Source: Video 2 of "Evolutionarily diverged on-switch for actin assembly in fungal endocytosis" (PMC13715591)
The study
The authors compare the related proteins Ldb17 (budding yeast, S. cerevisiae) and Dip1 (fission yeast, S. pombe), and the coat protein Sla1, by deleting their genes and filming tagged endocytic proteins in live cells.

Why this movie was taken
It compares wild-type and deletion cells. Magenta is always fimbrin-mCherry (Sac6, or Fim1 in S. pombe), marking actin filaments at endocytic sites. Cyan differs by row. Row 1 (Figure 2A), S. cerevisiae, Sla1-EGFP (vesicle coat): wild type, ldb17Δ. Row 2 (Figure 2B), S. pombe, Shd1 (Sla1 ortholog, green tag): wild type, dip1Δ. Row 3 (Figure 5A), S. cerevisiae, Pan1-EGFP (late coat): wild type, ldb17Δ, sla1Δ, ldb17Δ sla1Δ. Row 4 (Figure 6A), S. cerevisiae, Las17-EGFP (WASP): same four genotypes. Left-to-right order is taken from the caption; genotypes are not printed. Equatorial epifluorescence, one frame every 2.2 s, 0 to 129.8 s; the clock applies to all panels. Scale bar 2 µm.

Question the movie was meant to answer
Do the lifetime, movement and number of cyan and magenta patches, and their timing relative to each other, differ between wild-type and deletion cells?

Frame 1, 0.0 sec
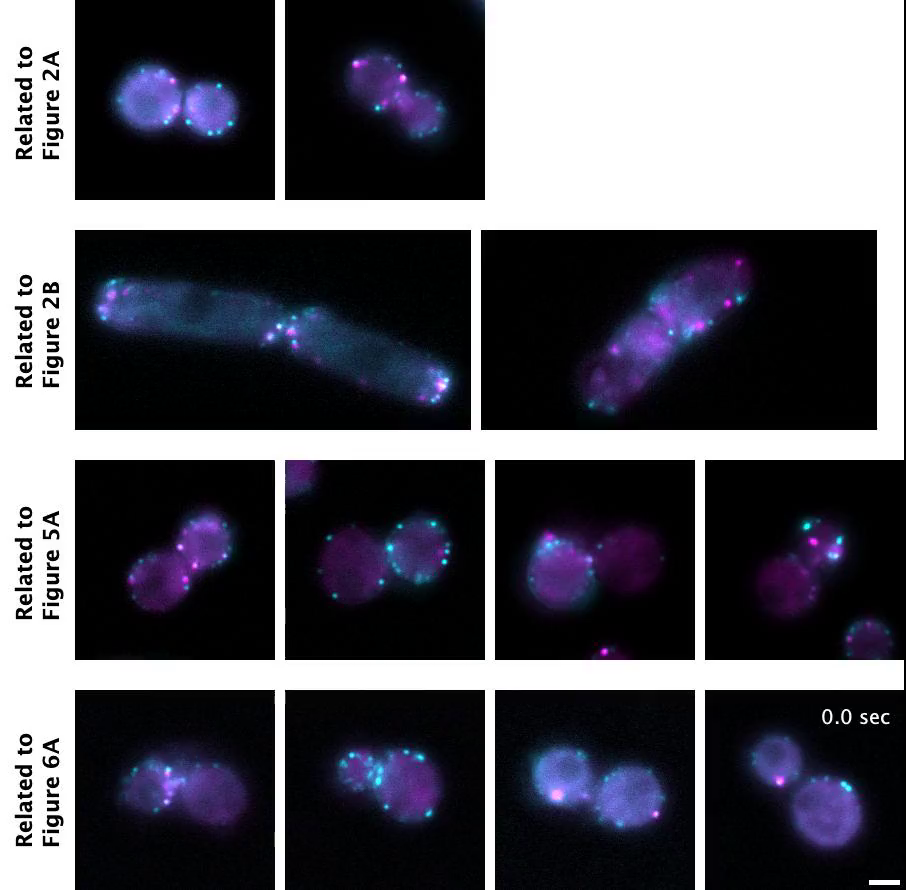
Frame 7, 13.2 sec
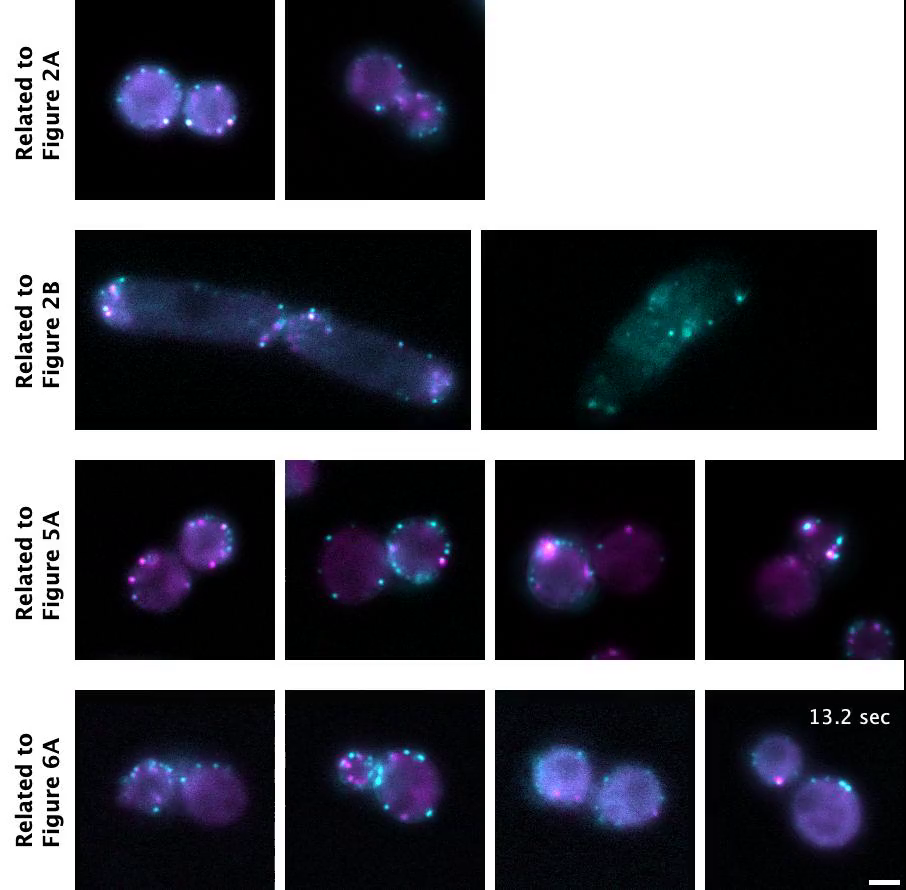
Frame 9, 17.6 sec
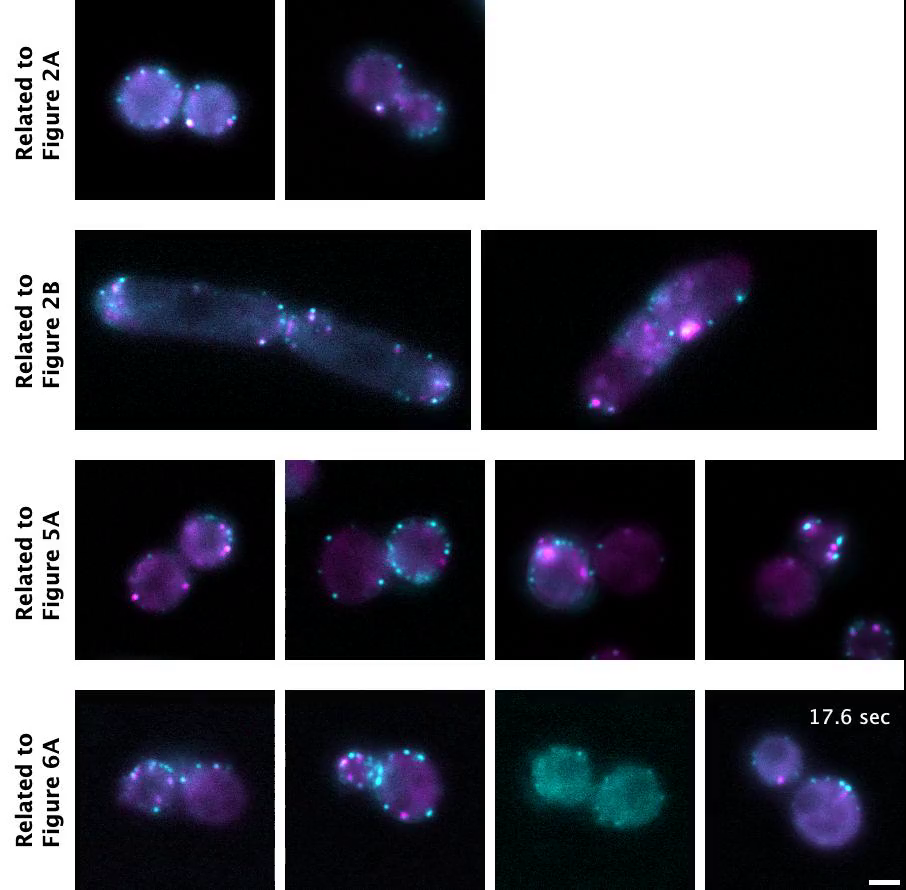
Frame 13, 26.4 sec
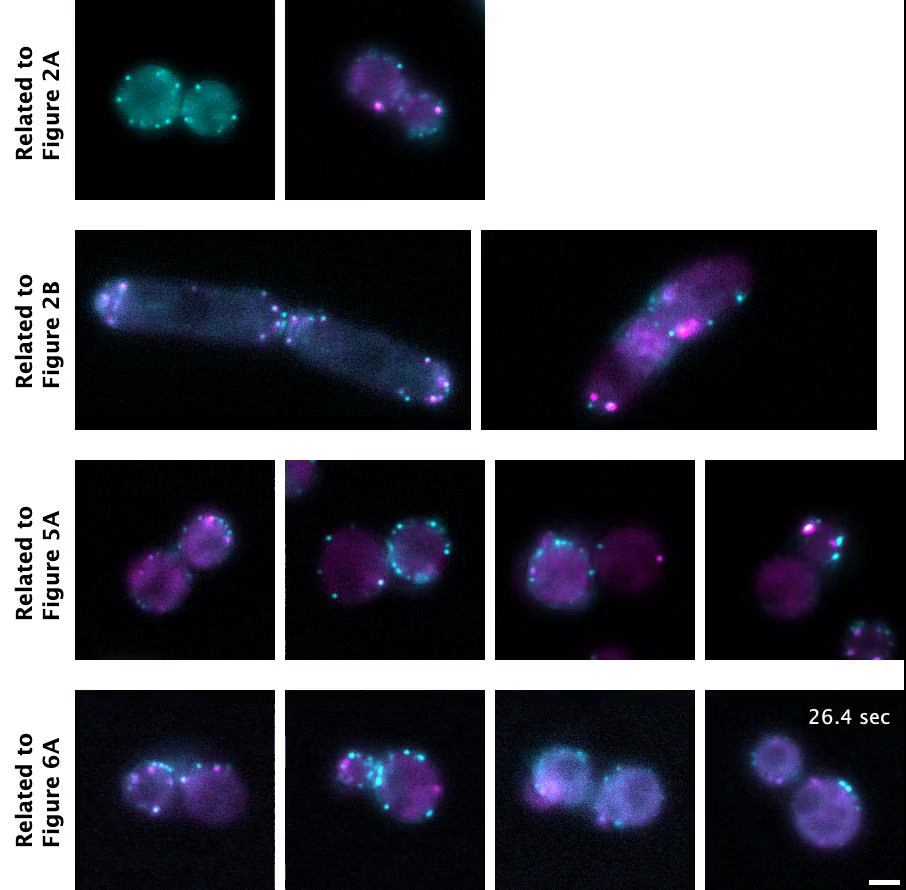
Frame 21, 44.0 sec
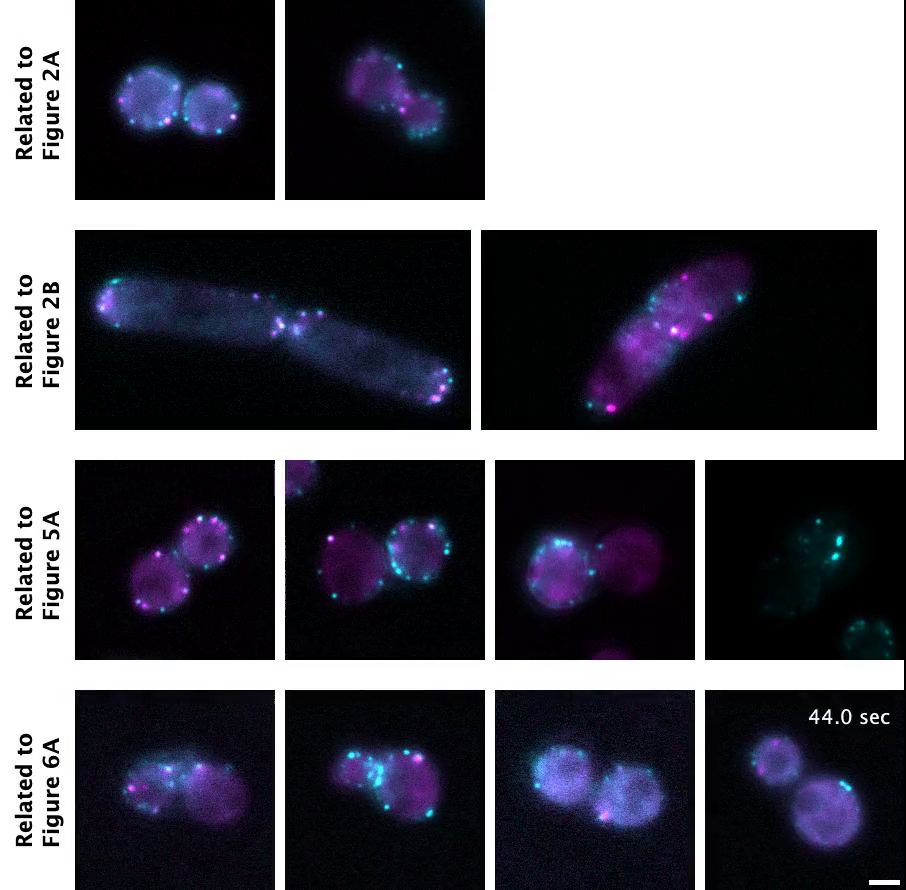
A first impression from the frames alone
Large actin bursts follow one another in a relay, usually one dominant burst at a time. Seen: in the double mutant bud, fimbrin is strong at the lower cluster at about 11-18 s. It is then strongest at the bud-end cluster (about 22-37 s), the lower pair (about 42-53 s), the remaining main cluster (about 55-73 s) and a different side of the bud (from about 88 s). Each new burst tends to grow as the previous one shrinks. Inference: either fragments from a disassembling burst seed the next one, or bursts compete for a limited pool of actin or Arp2/3 so that only one can dominate. The first predicts a short lag and a distance effect. The second predicts exclusion whatever the distance. Notes 3-7 describe the bursts singly, not their serial order. Only one cell is available, and two clusters gained fimbrin together near 42 s.

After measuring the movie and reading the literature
Serial actin bursts look like independent firing
In one double-mutant yeast bud large actin bursts light up one site after another, but four pairs among the eight bursts overlap, about as many as random timing would give, so the movie does not show that one burst hands over to, or blocks, the next.

The tests that could decide the mechanism, changing the actin or Arp2/3 pool and imaging whole volumes of many cells, cannot be run on this movie. The tests that could be run mostly came out against a relay.

Yeast lacking Ldb17 and Sla1 have lost the switch that starts actin assembly at endocytic sites. In the one bud available, coat protein Pan1 gathers into three large clusters and some small ones. The first reader saw a relay of fimbrin bursts, usually one at a time.

The order is seen. The strongest burst moves from the lower cluster (peak 13 s) to the bud end (31 s), the lower cluster again (51 s), the upper cluster (68 s) and two western sites (97 and 112 s). Pan1 falls 73-97% in four of eight episodes, the ordinary end of an endocytic coat. In three of eight it hardly changes, so firing does not always consume the site.

'One at a time' does not hold. Four pairs of the eight episodes overlap, against 5.3 expected from random placement (p=0.35). Two clusters are similarly bright at 9-15 s, and two rise together at about 42 s. Frame-by-frame overlap and dominance match randomly shifted traces. Against this reading, mean correlation and rate coupling lean towards alternation (p about 0.01-0.03, uncorrected), though the correlation disappears for the three big sites, and the four largest bursts barely overlap (p=0.24). One bud cannot exclude weak coupling.

Neither mechanism is supported. For seeding, six of 13 new patches started near an existing one, 3.4 expected (p=0.07), but one of sixteen variants passed p<0.05, and there was no positive control. A spot travelled from the lower to the upper cluster without setting off its large burst. For a shared pool, two clusters rising together gave the highest bud total, and the total later halved without replacement. Patch number was steadier than shuffled in three of four tracker settings, which track splitting could produce.

The paper states that events are fewer, actin patches last longest in the double mutant, timing 'appears random', mother filaments may be supplied stochastically, and fewer patches may be larger for a fixed total. Fragment seeding and 'touch and trigger' are discussed for related fungi. I found no analysis of burst order in the text read; figure images were unavailable. Independent firing is the best reading, about 70%; its cause is inferred.

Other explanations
Main-cause shares: independent firing 70, shared pool 14, seeding 8, imaging effect 8.
1) Limited pool of actin or Arp2/3 (14%). For: summed bud fimbrin stays 24-50 units in frames 1-35 while the active site changes; the statistics listed above. Against: overlap at chance; CV of summed signal 0.54 vs 0.66, p about 0.19; L and U rising together give the highest bud total (frame 22); the total halves after frame 36 without an equal replacement. The decisive test (lower the monomer or Arp2/3 pool; whole-volume total) cannot be run here, and clipping hides peaks.
2) Seeding by fragments or contact (8%). For: new patches within 0.9 um of an existing one 6 of 13 vs 3.4 expected, p=0.07; W1 starts 0.65 um from an interior spot; a patch track begins 0.66 um from an existing patch at frame 16 near L (faint, L stays at baseline until frame 19) and 0.38 um at frame 26 at U. Against: of 16 radius/tracker variants p is 0.02-0.88 and only 1 is below 0.05; a spot moved from L toward U in frames 8-13 without the large U burst, which began at frame 26; the frame-19 onset at U was 1.22 um from its neighbour. Excess nearness is absent in the other panels, including dip1-delta, so the test has no positive control and may be biased downwards in dense cells. Sub-resolution fragments would be invisible.
3) Focus, motion or display effect as main cause (8%): one plane, clipping, bleaching correction. Against: 73-97% Pan1 loss in 4 of 8 episodes.

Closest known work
Nearest: PMC13715591 (opened; source paper): same experiment; rare, prolonged, randomly timed actin assembly and a fixed-pool suggestion; does not analyse serial order in the text read. PMC9168731 (opened, passages): dip1-delta S. pombe has slow, variable initiation; cites cofilin-severed fragments from old patches seeding new sites; other yeast, no serial order. PMC12422587 (opened, passages): A. nidulans dip1-delta; mentions a 'touch and trigger' model for S. pombe and severed filaments as seeds. PMC7707826 (opened, keyword passages): Dip1-Wsp1 synergy. PMC5559269 (opened, keyword search without match; abstract only): Arp2/3 threshold switch. Chen and Pollard 2013, Basu and Chang 2011 and Burke 2014 were not opened. Left as new: only a descriptive order of bursts in 1 bud, not distinguishable from chance by overlap.

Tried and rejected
Overlap and dominance against circular shifts: at chance. Event placement without wrap-around, same-site collisions forbidden: at chance for 8, 6 and 4 episodes. Correlation and rate coupling: p 0.01-0.03, but uncorrected, and correlation vanishes for three big sites. The Las17 double-mutant correlation (p=0.007) was dropped because a region lay outside the cell. Nearness of new patches: borderline, not robust. Patch-count regularity: 3 of 4 settings, kept as a lead; wild type p 0.06-0.50; the no-wrap null of a check was low even in wild type and is uninformative. My earlier statement that each big cluster is consumed by its burst was too broad: a check shows 3 of 8 episodes with little Pan1 loss.

